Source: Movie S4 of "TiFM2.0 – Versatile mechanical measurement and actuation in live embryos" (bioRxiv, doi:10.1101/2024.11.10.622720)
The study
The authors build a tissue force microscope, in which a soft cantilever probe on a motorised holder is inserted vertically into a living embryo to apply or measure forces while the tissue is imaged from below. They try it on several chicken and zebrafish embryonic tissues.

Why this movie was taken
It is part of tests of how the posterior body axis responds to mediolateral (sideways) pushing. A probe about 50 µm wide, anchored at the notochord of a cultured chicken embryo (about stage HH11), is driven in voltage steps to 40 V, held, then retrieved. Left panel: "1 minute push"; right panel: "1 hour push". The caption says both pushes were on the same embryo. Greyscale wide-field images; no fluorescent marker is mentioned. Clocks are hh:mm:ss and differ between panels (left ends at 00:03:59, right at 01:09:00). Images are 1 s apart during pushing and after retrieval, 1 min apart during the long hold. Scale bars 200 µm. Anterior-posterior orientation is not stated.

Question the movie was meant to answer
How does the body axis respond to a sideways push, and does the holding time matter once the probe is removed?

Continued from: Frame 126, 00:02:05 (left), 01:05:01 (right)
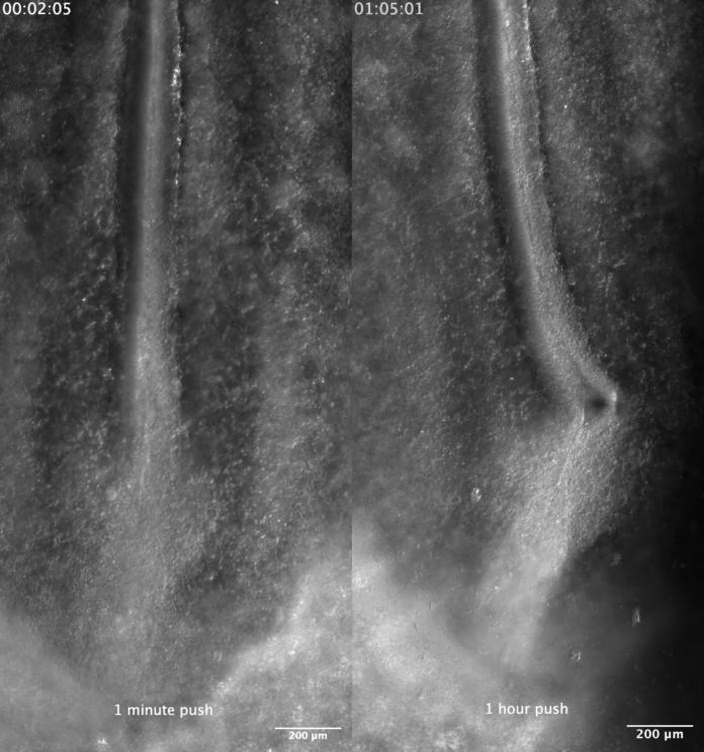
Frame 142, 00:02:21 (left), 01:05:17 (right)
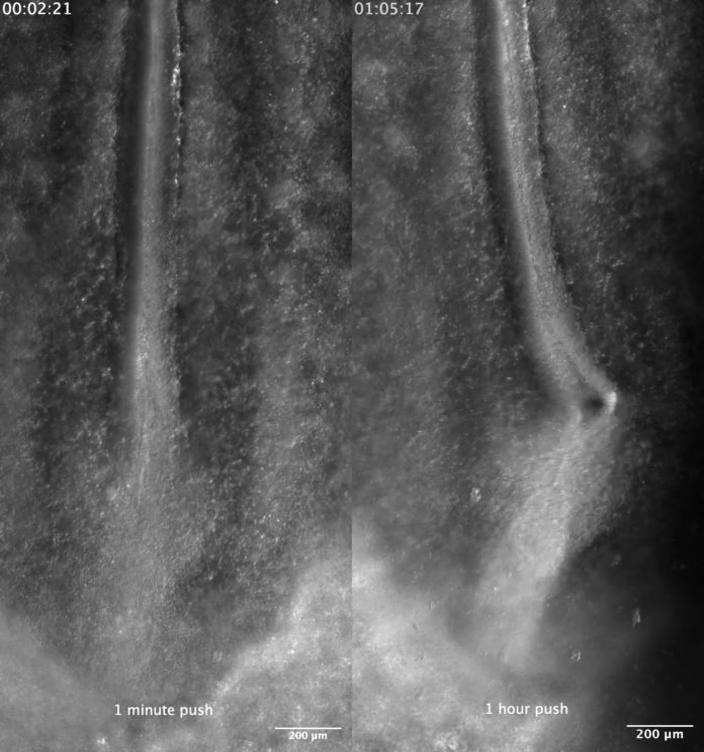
The 1 hour axis stays bent and still for about 15 s, then the tissue around the probe is abruptly disturbed, probably because retrieval is starting. Up to that moment the kink, the short remaining gap and the closed crease hold their places, so cantilever and tissue are close to balance on this timescale.

In the final second or so, the cord beside the probe, the crease and the upper posterior mass smear sideways together, while the anterior cord stays sharp and in place. The gap's back face and the probe tip shift roughly 5-15 µm back toward the midline. Motion during the exposure would explain this local blur better than whole-field defocus, although lifting of the tissue by the probe could contribute. Cord and posterior tissue moving together suggests they remain mechanically coupled.

The probe was therefore still in place at 01:05:01, and the gap closure then was not a response to its removal. Elastic recoil cannot be judged yet. The 1 minute axis is unchanged.

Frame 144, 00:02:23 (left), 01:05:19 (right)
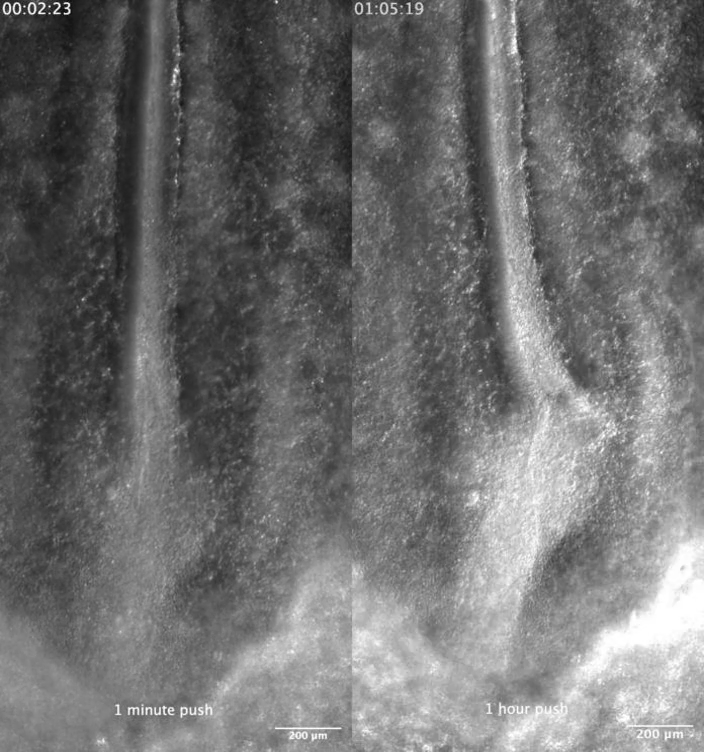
The axis in the 1 hour panel is now unloaded and recoiling, so an hour of holding has not dissipated all its stored elastic stress. The bright tip is gone and the far flank is no longer shaded, which confirms that the earlier smear was retrieval beginning. The anterior cord swings back roughly 40-60 µm, and the cord and crease beside the former gap about 100-110 µm. Most of this appears in the first frame after retrieval, and the kink still returns about 25 µm in the next second, carrying the crease with it. An unrecorded pause could hide the true rate.

This first spring-back is as large as that after the short push, about 100 µm near the probe over the same two frames, so little recoverable stress seems to have been lost. A strong kink remains, but slower viscous recovery can still follow. The gap has collapsed to rough tissue and a long midline crease, and contact there does not show healing. Mesenchyme on the pushed side forms a grainy band curving past the bump, perhaps compacted by the push, and a dark hollow now shows beside the posterior mass on that side, perhaps where tissue was folded or thinned.

The 1 minute axis is unchanged.

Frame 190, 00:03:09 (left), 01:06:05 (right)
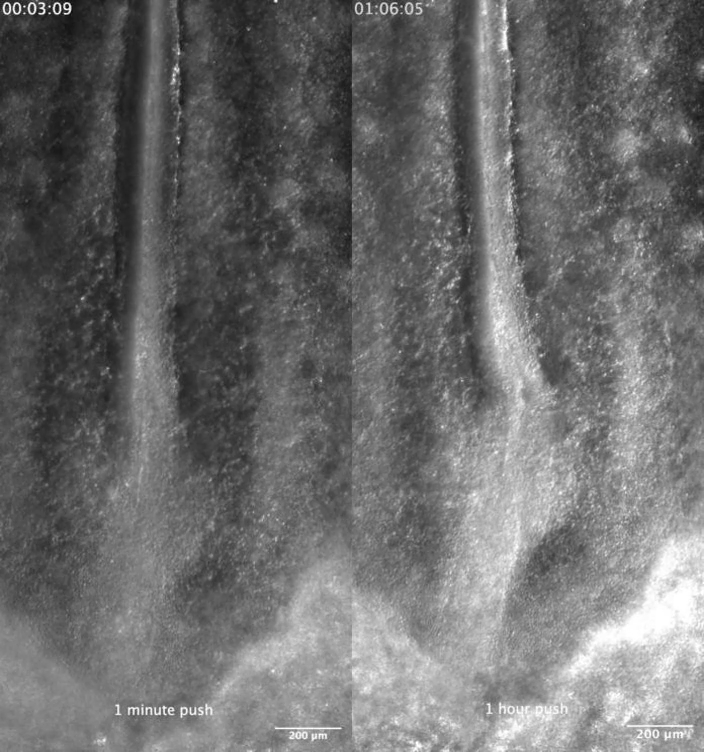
The axis in the 1 hour panel keeps straightening, but its recoil is running down while a distinct kink remains. The kink falls back roughly 40 µm in the first 8 s and about 45 µm over the next 38 s, so its speed drops from about 5 µm/s to near 1 µm/s. Cord farther from the kink returns less, about 55-60 µm nearby and about 30 µm at the anterior end. The grainy mesenchyme on the pushed side follows by about 80 µm, as much as the kink itself, so it remains coupled to the cord.

The 1 minute axis was nearly straight 15 s after retrieval, whereas this one is still bent at about 47 s. Yet it has already recoiled about 200 µm near the probe, as far as the 1 minute axis has done in all, so the hour did not simply drain away its elastic stress. It began from a sharper bend, and the part gained during the hold by stress relaxation, cell rearrangement or matrix slippage is probably what is left. However, the larger split, and damage from an earlier push, could contribute. A small pit and the midline crease persist at the kink, so the local injury remains.

The 1 minute axis is unchanged.

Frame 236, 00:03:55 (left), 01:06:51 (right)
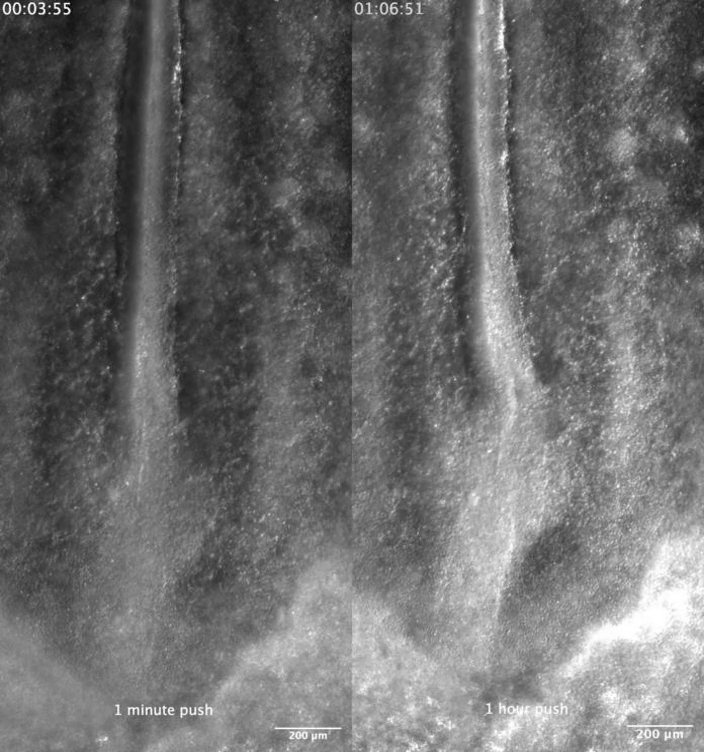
The 1 hour axis is still unbending, now along a slow viscous tail. Over 46 s the kink and the crease beside it return about 20 µm toward the midline, while the anterior cord moves only about 10 µm. Tissue near the extraembryonic border also moves about 10 µm, so roughly half of this is a shared return of the whole region and the rest is the bend itself relaxing. Grainy mesenchyme on the pushed side follows by about 15-25 µm, so cord and flank remain coupled.

The kink moves at roughly 30 µm/min, slower than before but still far faster than typical presomitic cell migration. Residual elastic stress draining against tissue viscosity and surrounding matrix probably still drives it. Some of the remaining bend is therefore delayed recovery, and the bend remodelled during the hold, if any, is smaller than the kink suggested at 47 s. Even so, an obvious kink persists about 1.5 min after retrieval, far longer than after the short push. The crease also persists, so healing of the injury is not shown.

The 1 minute axis is unchanged.

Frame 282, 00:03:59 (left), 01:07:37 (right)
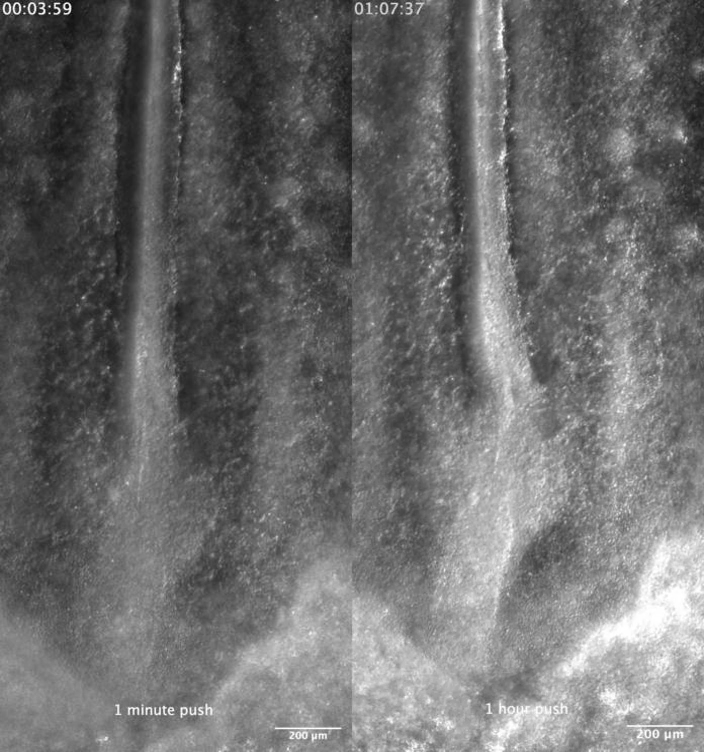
The 1 hour axis is still recovering, but its recoil has slowed again and a clear kink remains about 2 min 20 s after retrieval. Over 46 s the kink and its crease move roughly 9 µm back toward the midline, less than half the previous interval's movement. The pushed-side mesenchyme beside them returns by the same amount, about 10 µm, the opposite flank by 4-7 µm and the anterior cord by about 3 µm.

The return therefore still grades along the axis, and the flank relaxes together with the cord, as expected if their matrix connection survived and they drain one shared store of elastic stress through viscous tissue. At about 12 µm/min it still outpaces typical presomitic cell migration, so it is probably mostly passive. A remaining bend with so little recoil left suggests that part of it was set during the hold, by stress relaxation, cell rearrangement or matrix slippage, although local splitting could also contribute.

The crease persists without reopening, which does not show healing. The 1 minute recording ends at 00:03:59 with its axis nearly straight, so it offers no later comparison.

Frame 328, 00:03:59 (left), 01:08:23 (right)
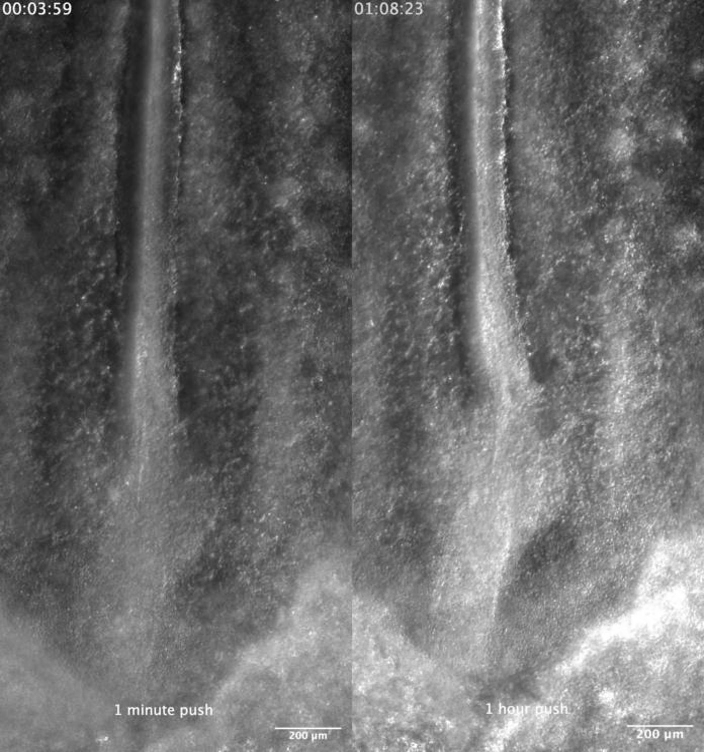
The 1 hour axis is unbending only very slowly, and a clear kink remains about 3 min after retrieval. The kink and crease creep about 7 µm farther toward the midline over 46 s, with no sudden step. The pushed-side mesenchyme returns by about 8 µm, the opposite flank by 3-5 µm and the anterior cord by about 2 µm. The last recoil is thus largest around the former probe site but is shared by the flank the probe compressed, as expected if a little elastic stress is still draining against viscous resistance. At about 9 µm/min it is only somewhat slower than before, so the decay is flattening into a long tail.

The kink's persistence at this slow rate strengthens the case that part of the bend was set during the hold. Stress relaxation, cell rearrangement and matrix slippage would leave the same shape, and local tearing could add to it. Very slow recovery beyond this recording is also possible. The crease stays shut but visible, so its faces hold together without evidence of healing.

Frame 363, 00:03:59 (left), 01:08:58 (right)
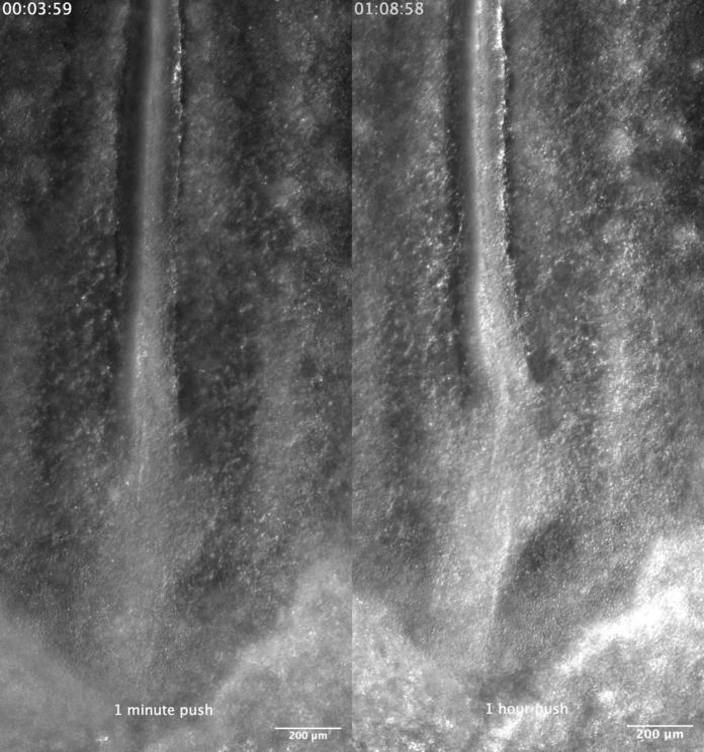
The 1 hour axis is still unbending, though barely, and the kink is there about 3 min 40 s after retrieval. Over 35 s the kink and crease move about 4-5 µm toward the midline and the pushed-side mesenchyme about 6 µm, while the anterior cord moves less than 2 µm. At about 8 µm/min this is hardly slower than in the previous interval and still several times faster than the roughly 1 µm/min expected of presomitic cells. It is therefore probably a last, long viscous tail, and the bend has not reached its final shape.

With the recording almost over, the contrast with the nearly straight 1 minute axis supports a hold-time effect: the short push was mostly stored elastically, whereas the long hold probably let part of the bend set as contacts or matrix slipped or cells rearranged. Because both pushes were on one embryo and the 1 hour push opened a larger split, accumulated damage remains an alternative. The closed crease still shows no sign of healing; in other work on chick embryos, probe wounds without a foil become hard to see within a few minutes (PMC10259510).

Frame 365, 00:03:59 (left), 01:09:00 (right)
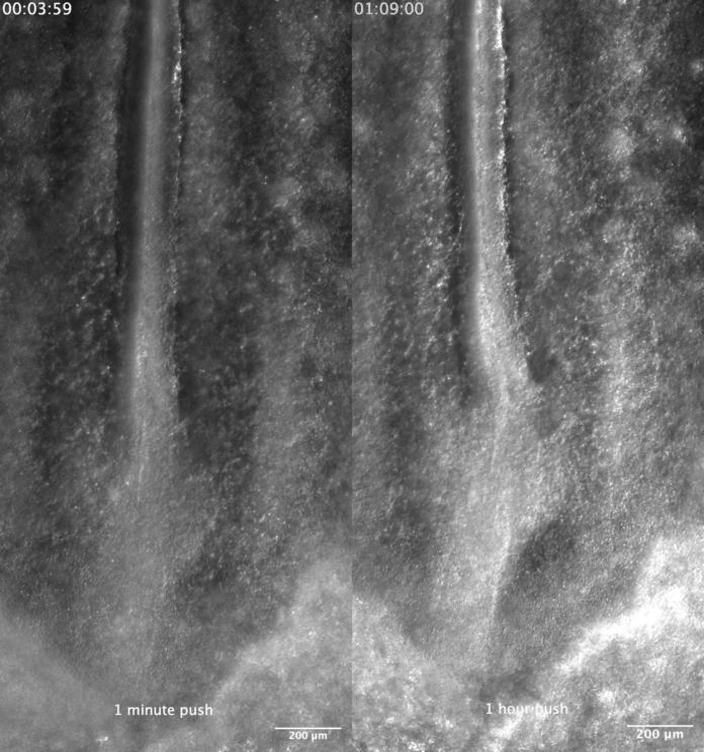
The 1 hour axis does not visibly change in these last 2 s: the kink, the closed crease and the flanking mesenchyme keep their places. This adds little, because the slow creep of the previous interval, about 8 µm/min, would move the tissue only about 0.3 µm, well under one pixel.

The recording therefore ends with the axis still kinked about 3 min 40 s after retrieval, whereas after the short push it was nearly straight within 15 s. The cord near the probe site lies about 50 µm off the line of the straight anterior cord, against about 20 µm after the short push and about 10 µm before either. In both cases the tissue first sprang back and then slowed, as a viscoelastic solid does, and the spring-back was no smaller after the hour; the long hold left more of the bend behind because the axis was bent more sharply when released. Stress relaxation through cell rearrangement or matrix slippage probably set part of it, though individual cells could not be followed. The larger split, prior loading of the same embryo or recovery slower than this recording could also contribute, so permanence is not shown.

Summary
The posterior axis behaved as a soft viscoelastic composite, its midline cord mechanically coupled to flanking mesenchyme and the posterior cell mass. Both axes began nearly straight. By 13 s the probe had bent each over several hundred micrometres, far too fast for cell migration; total travel reached about 290 µm. A slit opened behind the probe, so some contacts or matrix probably gave way.

After the short push (release by 00:00:45), cord and flank recoiled quickly, then slowly. Tissue near the probe returned about 160 µm in 15 s and about 200 µm in all, leaving the axis nearly straight with a faint midline line.

During the long hold the probe crept only about 40 µm. The whole tissue sheet shifted up to about 100 µm and back, returning near its earlier position at 00:22:00, so most of that movement was not remodelling. From about 00:52 the posterior mass slid toward the probe while the wedge closed and the kink sharpened. After retrieval (about 01:05:18) the kink recoiled about 245 µm, two thirds of it within 10 s, with a tail still running at about 8 µm/min at the end. It was still kinked at 01:09:00.

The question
Partly answered. The axis bends under a sideways push and recoils after both holds. Residual shape differs clearly: relative to the straight anterior cord, the cord near the probe site ends about 20 µm off line after 1 minute but about 50 µm after 1 hour, from about 10 µm at the start of each. The spring-back was no smaller after the hour, so an hour does not drain the elastic stress. The long hold instead left a sharper bend to recover from. This fits slow yielding through cell rearrangement or matrix slippage. In other work on younger chick embryos, short pushes gave elastic responses, and the authors expected plastic change only over minutes to hours (PMC3212891).

The cause remains open. There is one embryo, probably pushed for 1 minute first, and the long push opened a larger split. The anterior cord also ended well beyond its starting line, so whole-embryo shift or rotation makes shape safer evidence than absolute position. Recovery was unfinished, so permanence was not tested.

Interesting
1. The wedge closed while still loaded, mainly after 00:52, as the posterior mass moved 40-50 µm toward the probe and the tissue came into focus. The mass, or a change in tissue height, may have pressed it shut; adhesion or actomyosin contraction could have helped. Confidence is high for closure and low for active repair. Test with membrane and myosin reporters, blebbistatin and focal stacks.

2. The split ran lengthwise and stayed local. In other work, pulling the chick axis along its length caused no tearing (PMC10259510), so sideways load may expose a weak midline plane, perhaps between notochord and neighbouring tissue. Confidence is moderate, since insertion may have started it. Test by sectioning, laminin and fibronectin staining, and inserting the probe off the midline.

3. The long bend became a hinge near where the cord merges with the posterior mass, while the anterior cord stayed smooth. Less mature posterior tissue may yield more easily. Confidence is low to moderate, because the probe also concentrates strain there. Test by pushing at several axial levels in fresh embryos, tracking labelled cells to separate rearrangement from stretching.

